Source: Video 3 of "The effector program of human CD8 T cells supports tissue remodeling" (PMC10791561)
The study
The authors ask whether human CD8 T cells, usually viewed as killer cells, also influence tissue regeneration, using wound, tumour spheroid and organoid assays. Here the organoids are human extrahepatic cholangiocyte (bile duct) organoids, called ECOs, grown from gallbladder tissue of donors.

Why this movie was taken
It is the control group, "ECO only", for an experiment in which cell-free supernatant of activated CD8 T cells is added to organoids (that condition is a separate movie). 20 ECOs were dissociated and cultured in a matrigel dome in a well of a 48-well plate, without T cells or their supernatant; the methods give medium with the T-cell activation reagent as the negative control. Single bright-field view, no fluorescent markers; z-stacks merged by the Incucyte system. The methods give one scan every 8 h. The printed clock runs from 0d 0h 0m to 4d 23h 42m. Scale bar 1.70 mm; field 6.33 x 5.66 mm.

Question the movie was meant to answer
What do dissociated organoids do over about five days without T-cell supernatant, in number and in area?

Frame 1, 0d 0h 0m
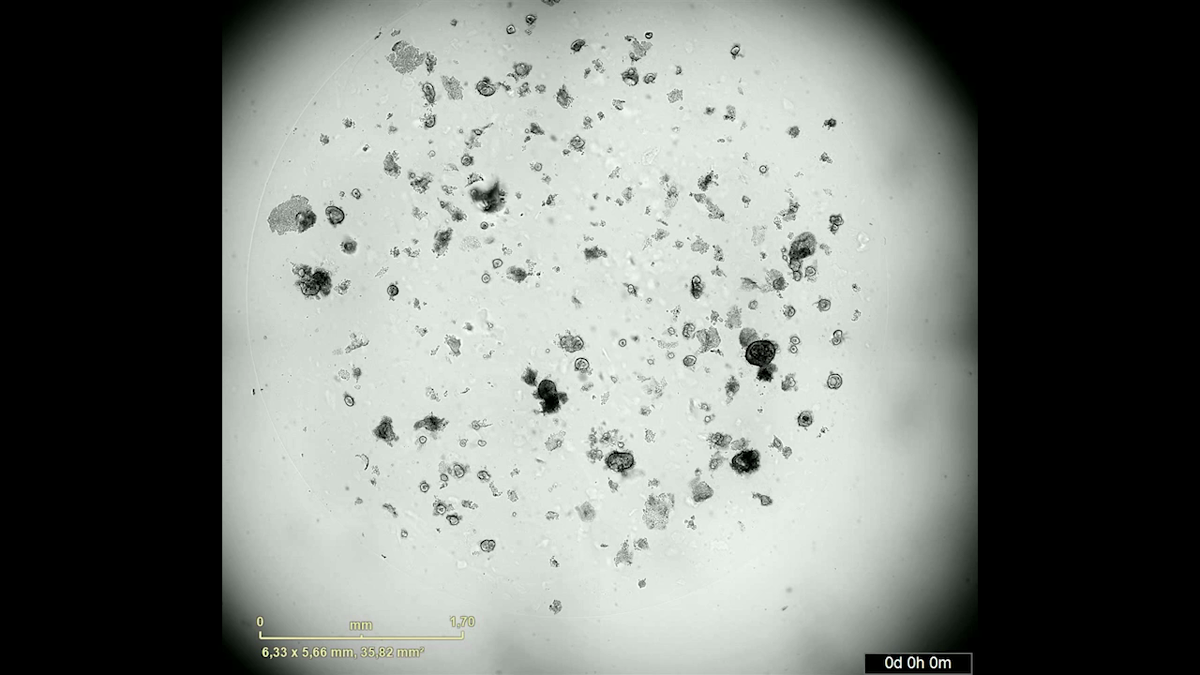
Cholangiocytes are the epithelial cells that line bile ducts and the gallbladder. In matrigel, such cells typically form a hollow cyst: a polarised single layer with its basal side on the matrix and its apical side facing a fluid-filled lumen. Cysts enlarge as the cells divide and as ion transport draws water into the lumen, so area reports both growth and swelling. Breaking organoids apart tests regeneration: surviving fragments must reseal, repolarise and reopen a lumen. This control asks how far the epithelium gets without T-cell supernatant, the baseline for judging any T-cell effect.

At the start, the dome holds a heterogeneous, mostly collapsed population. Many pieces are irregular, grainy sheets and clumps with no visible lumen, probably torn epithelium mixed with dead cells. Scattered among them are small rings, roughly 70 to 130 µm across, whose sharp rim and clear centre indicate closed cysts; they either survived dissociation or resealed before this first scan. A few larger bodies, about 200 to 300 µm, are dense and dark, probably incompletely dissociated organoids packed with cells or debris. Bright field cannot tell living from dying fragments, so which pieces can regenerate will show only in what they do next.

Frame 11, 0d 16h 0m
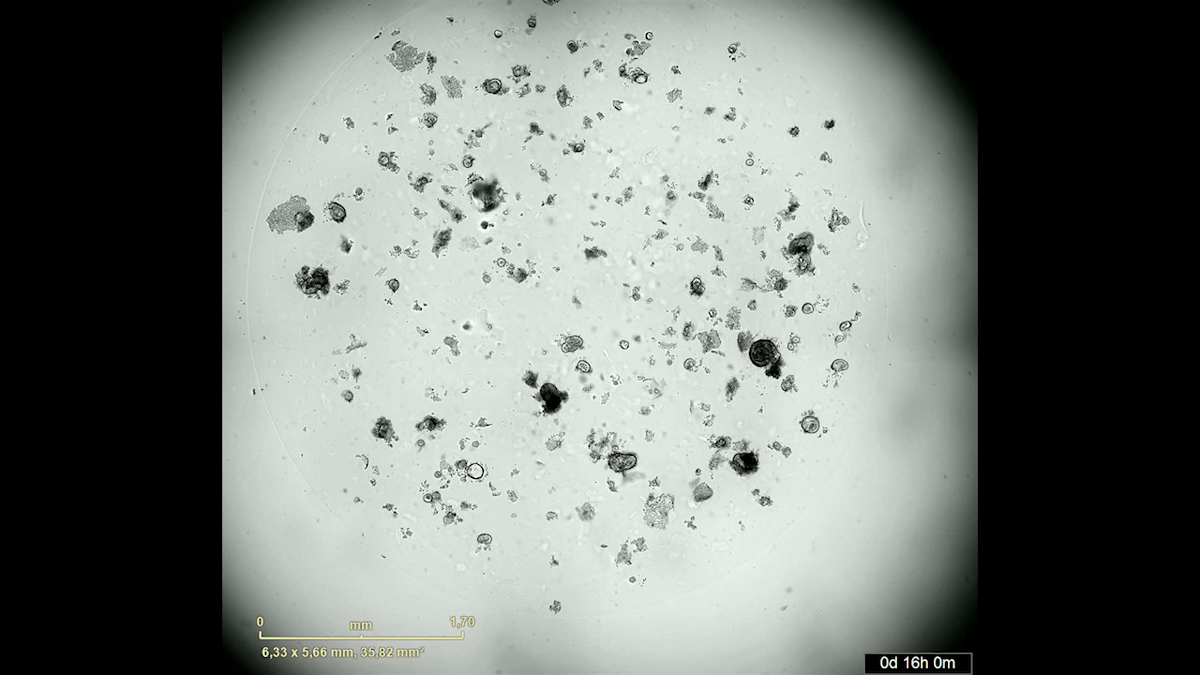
A small subset of the epithelium is regenerating: a few cholangiocyte cysts have opened clear lumens within 16 h, while most fragments have not responded. The clearest case, among the small rings in the lower part of the dome, is now a thin-walled cyst of about 150 µm with an empty-looking interior. Another, near the dome edge, has grown from a compact body with a dark core into a rounder, clearer ring of about 160 µm. Expansion this early probably owes more to ion-driven fluid secretion behind resealed tight junctions than to division, though bright field cannot separate them.

Inflation is not steady. One tiny cyst near the centre swelled by 8 h, then partly shrank, suggesting a leak or rupture. Fresh grains lie beside several cysts, probably shed or expelled dead cells.

The flat grainy sheets have kept their outlines, supporting the view that many are not viable. The large dark bodies remain dense.

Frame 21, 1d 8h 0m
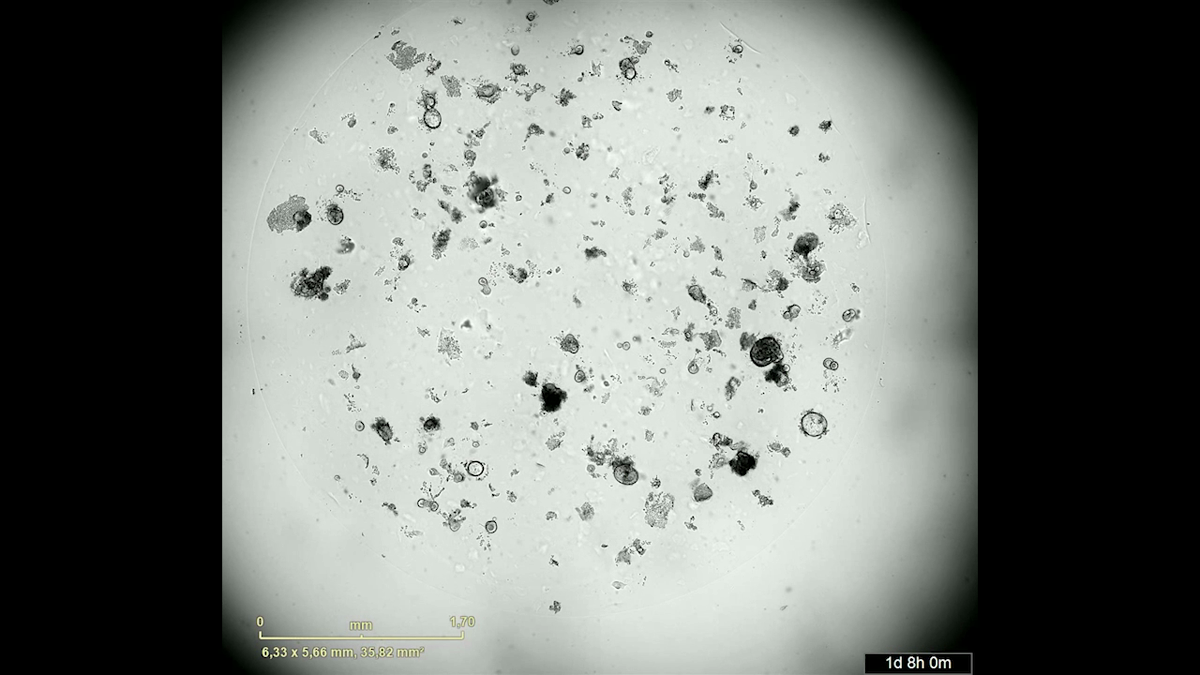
Regeneration is diverging: a few cholangiocyte cysts keep expanding while others fail. The cyst near the dome edge grows fastest, from about 155 to 215 µm across, mostly by 1d 0h. Its lumen is clear and its wall thin, so the epithelium is probably sealed and secreting fluid faster than it leaks. If it is roughly spherical, its volume has risen more than 2.5-fold, with swelling probably contributing more than division. In the upper part of the dome, a dark clump has given rise to a clear cyst of about 160 µm, so some compact pieces were viable.

The early leader in the lower dome grew to nearly 160 µm by 1d 0h, then shrank to about 140 µm, so even an open cyst can lose fluid. A small cyst near the large dark organoid swelled by 1d 0h, then folded by 1d 8h, which fits rupture or leakage. Elsewhere a ring has given way to scattered grains, probably dying cells. An angular body in the lower dome became rounder, suggesting reinflation.

Most flat sheets remain unchanged, but a few grainy fragments now have a thin, pale margin, first seen at 1d 0h. Their cells are probably beginning to spread. Without T-cell supernatant, regeneration so far is real but sparse and reversible.

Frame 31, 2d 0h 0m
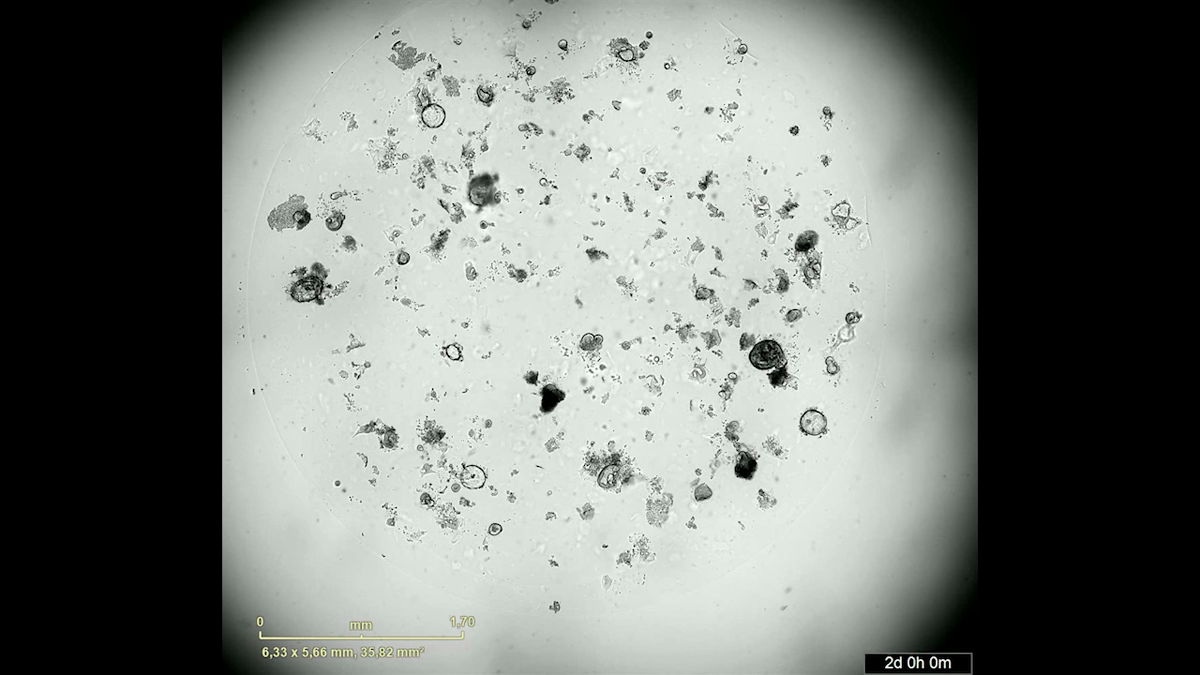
Regeneration is still turning over, with some cholangiocyte cysts opening or refilling while others lose volume. The early leader in the lower dome has recovered from its dip, growing from about 140 to 215 µm, mostly by 1d 16h, and the upper cyst has reached a similar size. The dome-edge cyst now holds near 230 µm, so secretion may be balanced by leak or wall tension.

The irregular clump near the opposite edge opened a lumen by 1d 16h, but its interior was folded and dense again by 2d. The large cyst beside grainy debris in the lower dome has also folded, as has a small ring near the large dark organoid. Partial deflation fits rupture or leakage, and does not prove death.

More fragments are now thin, angular sheets, including one near the upper cyst and one at the dome edge, so some cholangiocytes are probably spreading flat, perhaps on the well bottom. The two courses need not exclude each other: a grainy fragment that had put out a thin margin by 1d 0h has been replaced by a clear cyst of about 130 µm. A grainy cluster near the dome edge also encloses an open space. Such fragments therefore probably retained living epithelium.

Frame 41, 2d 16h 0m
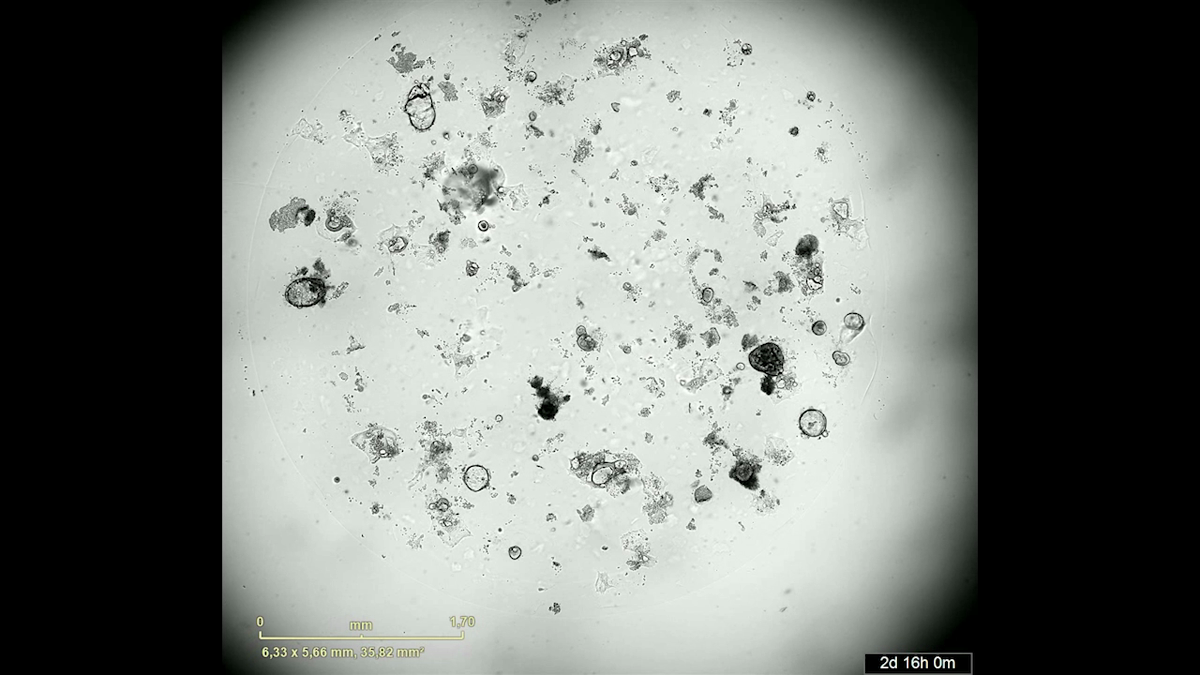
The control epithelium is still cycling between collapse and reinflation, while more cholangiocytes spread flat. The irregular clump near the dome edge, folded at 2d 0h and still dense at 2d 8h, reopened by 2d 16h as an oval cyst of roughly 350 by 250 µm. This supports the earlier view that deflation is not death: its cells probably resealed and secreted fluid again. The upper cyst did the same, buckling by 2d 8h, then refilling as a larger elongated body that may have merged with its neighbour.

The two steadiest cysts stay between about 215 and 240 µm, one of them losing a little volume after 2d 8h. Elsewhere, the clear ring that had replaced a grainy fragment collapsed into pieces by 2d 8h and has not recovered. The blurred organoid in the upper dome swelled by 2d 8h from a compact dark body into a wider, paler, rounded mass, with its dark material left to one side. It is out of focus, but this fits a lumen filling inside it.

Spreading is now common. Several fragments, including a curled one near the large dark organoid, are thin, angular sheets whose cells no longer seem to enclose a lumen.

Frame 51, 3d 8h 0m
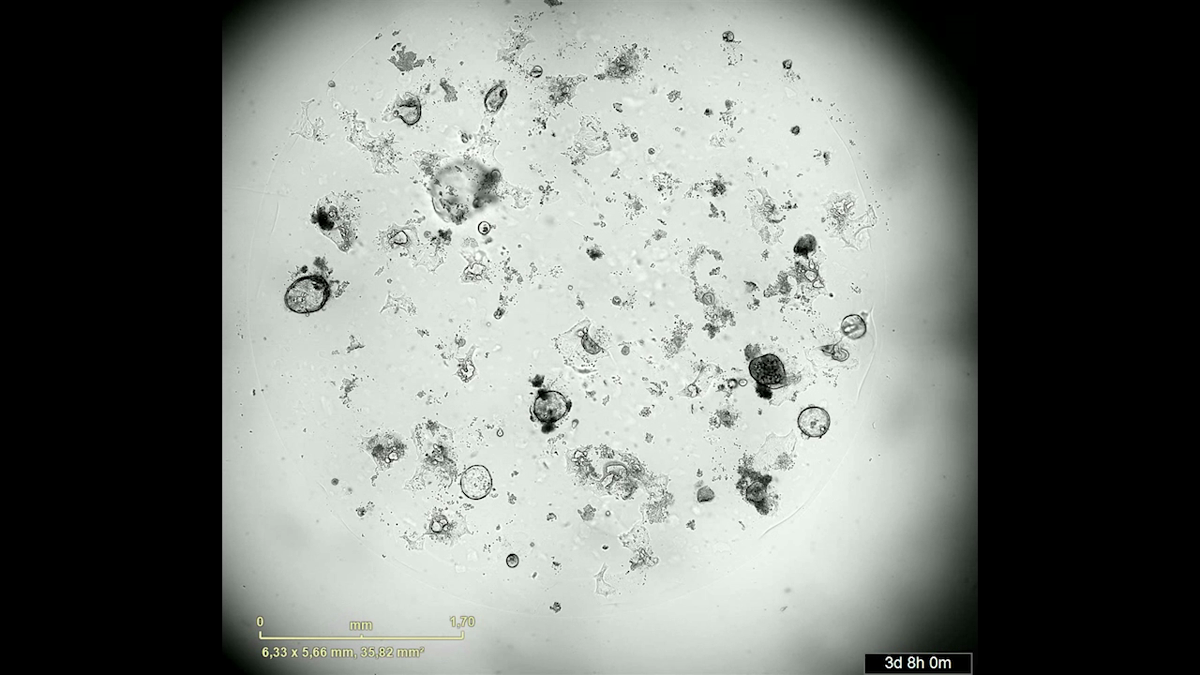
Some long-dense epithelium is now reopening, so the control is still recruiting regenerating cholangiocytes on the fourth day. The dark clump in the lower dome was still compact at 2d 16h, lightened slightly by 3d 0h, then opened by 3d 8h into a cyst of about 300 µm, with dark debris still on its rim. Its surviving cells probably resealed around a lumen and secreted fluid into it. The blurred organoid in the upper dome keeps inflating, now with a clear interior and a sharp curved margin, at more than 500 µm. In the upper dome, a piece that was still a grainy mass at 2d 16h opened by 3d 0h into a second clear cyst of about 190 µm. The two steadiest cysts have grown to roughly 270 to 285 µm, and the oval one at the opposite edge to about 350 µm.

Loss continues alongside this. The first upper cyst, elongated at 2d 16h, shrank and folded inward by 3d 0h, a cyst that formed near the top had collapsed into grains by 3d 8h, and the one in the lower debris folded.

Thin, angular margins now surround more fragments, supporting the idea that some cells are spreading flat.

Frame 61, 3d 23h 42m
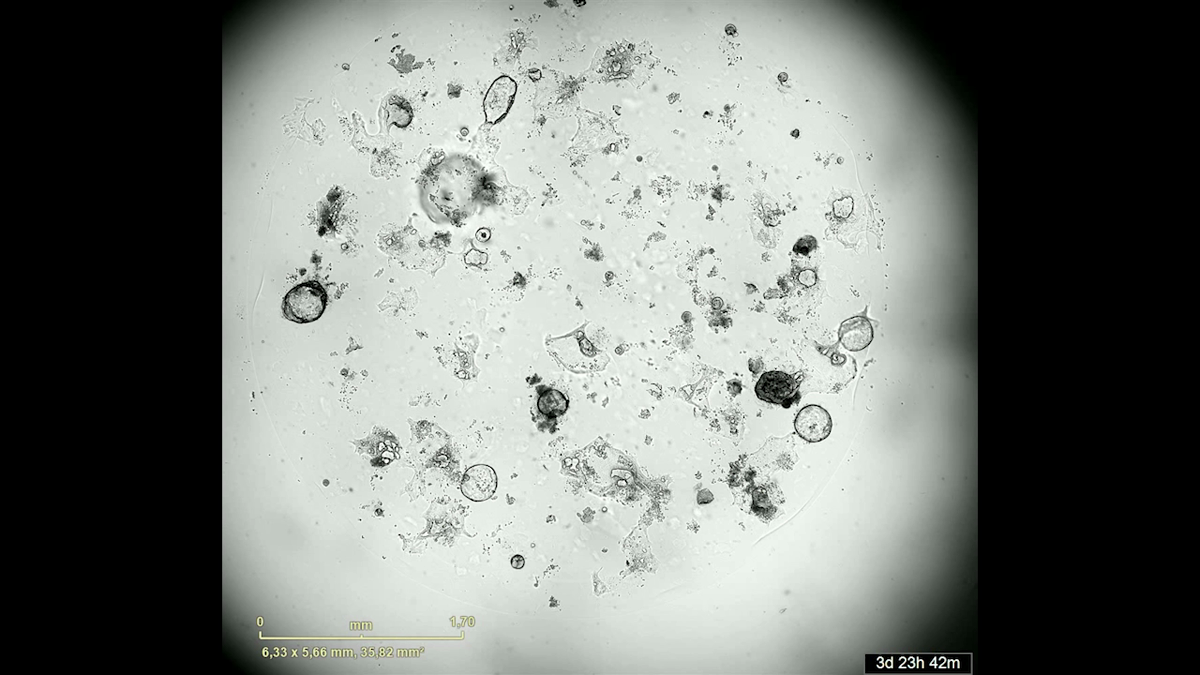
The control epithelium now follows two courses: sealed cysts inflate while neighbouring cholangiocytes spread flat. The steadiest cyst, at the dome edge, rose without pause from about 270 to nearly 320 µm. The early leader in the lower dome ends at the same size but by a different route: it shrank from about 285 to 250 µm by 3d 15h 42m, then refilled within 8 h, doubling its volume if roughly spherical. A smaller cyst at the same edge grew from roughly 215 to 300 µm, with pointed extensions suggesting traction from attached cells. After so many days, division probably adds wall area while secretion fills the lumen.

Less stable cysts cycle more widely. The second upper cyst, open at 3d 8h, had collapsed by 3d 15h 42m, yet within 8 h was a clear oval of about 400 by 250 µm; refilling that fast fits secretion better than division. The first upper cyst stays partly folded. The recently opened dark clump fell to about 240 µm and has barely recovered.

Spreading is clearer too. A folded fragment near the centre of the dome and the lower debris have broad, angular margins, and a ring in the lower dome swelled, then gave way to a flat sheet. These cells are probably migrating on a surface, so regeneration measured as cysts alone would miss them.

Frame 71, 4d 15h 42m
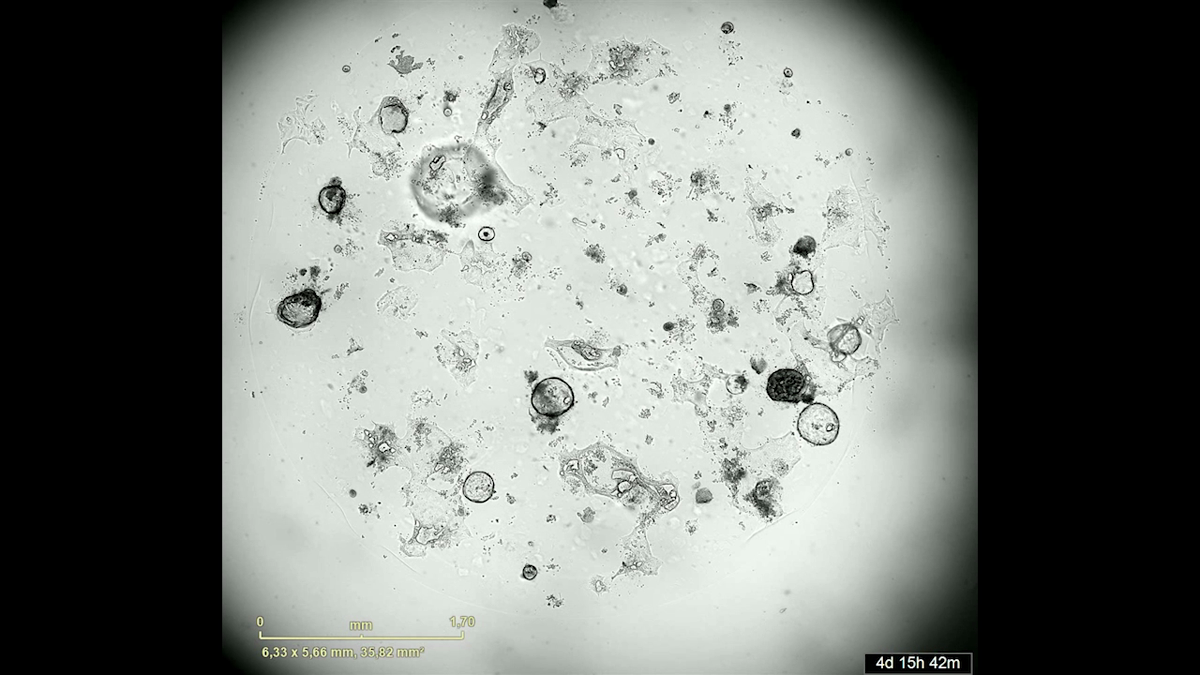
The control cholangiocytes are still reopening dormant pieces late on day five, but even established cysts can lose fluid. The formerly dark clump in the lower dome inflated from about 250 to 350 µm, completing its second filling. By 4d 15h, a dense, grainy clump near the dome edge had become a rimmed cyst of about 230 µm, and a grainy piece beside the large dark organoid had cleared into a smaller ring. Surviving cells in both probably sealed and began secreting. The upper blurred organoid widened to about 690 µm.

The two longest-lived cysts have parted again: the steady one at the dome edge grew to roughly 360 µm, while the lower one shrank from about 320 to 270 µm after 4d 7h, probably by leakage. The large cyst on the opposite edge reached about 410 µm, then folded in that same period.

The second upper cyst deflated by 4d 7h and has stayed a narrow strip, drawn out toward the upper organoid along a straight strand. Two small rings flattened into sheets, and the lower debris gained a smoother, more continuous margin around a few small lumens, which fits cholangiocytes joining into a spreading epithelium.

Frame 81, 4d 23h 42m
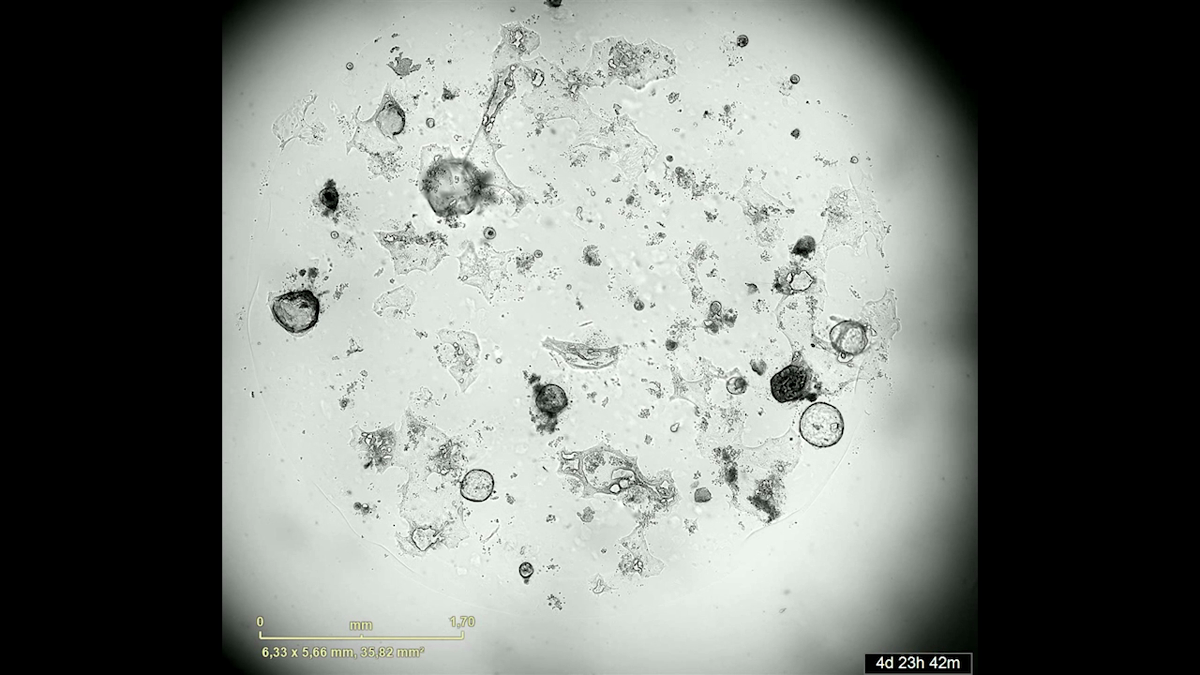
The control epithelium ends its fifth day still cycling, with sealed cysts filling as others lose volume. The large cyst on the edge opposite the steadiest one, folded eight hours ago, has refilled into a smoother body of nearly 400 µm, again too fast for division alone. The two long-lived cysts have grown slightly, to about 380 and 285 µm, so the leaking one has probably resealed.

In contrast, the formerly dark clump in the lower dome fell from 350 to about 260 µm and turned dense again, and the newly opened cyst near the edge collapsed to a dark remnant. The upper inflating organoid shrank from roughly 700 to 500 µm, probably by losing fluid, though a focus shift may exaggerate this.

Spreading continues: the first upper cyst now tapers to a point, suggesting traction, and neighbouring sheets have clearer, concave margins, partly a focus effect. Without T-cell supernatant, cholangiocytes regenerate, but unevenly and reversibly, so cyst area at one time point is an unstable measure.

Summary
Cholangiocytes rebuild bile duct epithelium by sealing into a polarised layer around a lumen, which probably enlarges through fluid secretion and division. At 0d the dissociated tissue is mostly grainy sheets, clumps and small rings of 70 to 130 µm. A minority regenerates first: clear cysts open by 16 h, and one reaches about 215 µm by 1d 8h while many fragments remain unchanged.

From the second day, cysts repeatedly fold and refill, probably by leaking, resealing and secreting again. Some dense pieces open late: the lower dark clump becomes a cyst by 3d 8h, and a clump near the dome edge opens at 4d 15h 42m, then collapses. In parallel, other cells flatten into angular sheets, first as thin margins at 1d 0h, commonly by 2d 16h, extensively by 4d 23h 42m. The epithelium thus ends as a mixture of inflated cysts, spreading sheets and inert debris. The two longest-lived cysts finish at about 380 and 285 µm, and the upper inflated body at about 500 µm.

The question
The movie answers partly. Without supernatant, a few organoids regenerate and enlarge. I see no clear cyst above 200 µm at 0d, one or two at 1d 8h, about four at 2d 16h and roughly six to eight from 3d 23h 42m. Meanwhile many small rings disappear by collapse, flattening or possibly merging, so total number does not clearly rise. Area per surviving cyst increases: the one cyst that grows without a clear setback widens from about 155 µm at 16 h to 380 µm at the end, a sixfold gain in area, whereas its longest-lived companion deflates at least three times on the way. Counts are by eye, in one well, and depend on whether dense bodies and sheets qualify. A second ECO-only movie of the study shows the same pattern, with a few large, cycling cysts among spreading sheets. Whether supernatant changes this cannot be judged from this movie.

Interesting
1. Cysts deflate and refill within 8 to 16 h, as the large cyst at the dome edge does between 4d 7h and 4d 23h 42m. Similar size oscillations are known in pancreas and cholangiocarcinoma organoid cultures, mostly below 400 µm, and are modelled as rupture when wall growth lags behind luminal pressure [PMC7903752]. Barrier repair, as well as growth, could therefore limit size here. I am confident of the cycling, less so of leakage. Imaging every 10 min with dextran in the medium would test this. Removing chloride may reveal the role of secretion better than blocking CFTR, because forskolin-driven swelling of human gallbladder organoids persisted with a CFTR inhibitor [PMC9171199].

2. Cells leave the cyst form and spread, from 1d 0h and clearly by 2d 16h. One spread fragment was later replaced by a cyst, and some rings later became sheets, so the two forms may interconvert. This may be a migratory, wound-like state or simply contact with plastic. Spreading is fairly certain, its cause is not. Confocal depth, KRT19, E-cadherin, vimentin and EdU staining, and suspended matrigel would separate these.

3. The large dark organoid moves about 300 µm relative to an inert fragment nearby, mostly after 2d 16h. A straight strand also links a collapsed upper cyst to the upper organoid from 4d 7h 42m. Spreading cells may pull on neighbours, though softening matrix could contribute. I hold this tentatively; embedded beads and blebbistatin would test it.

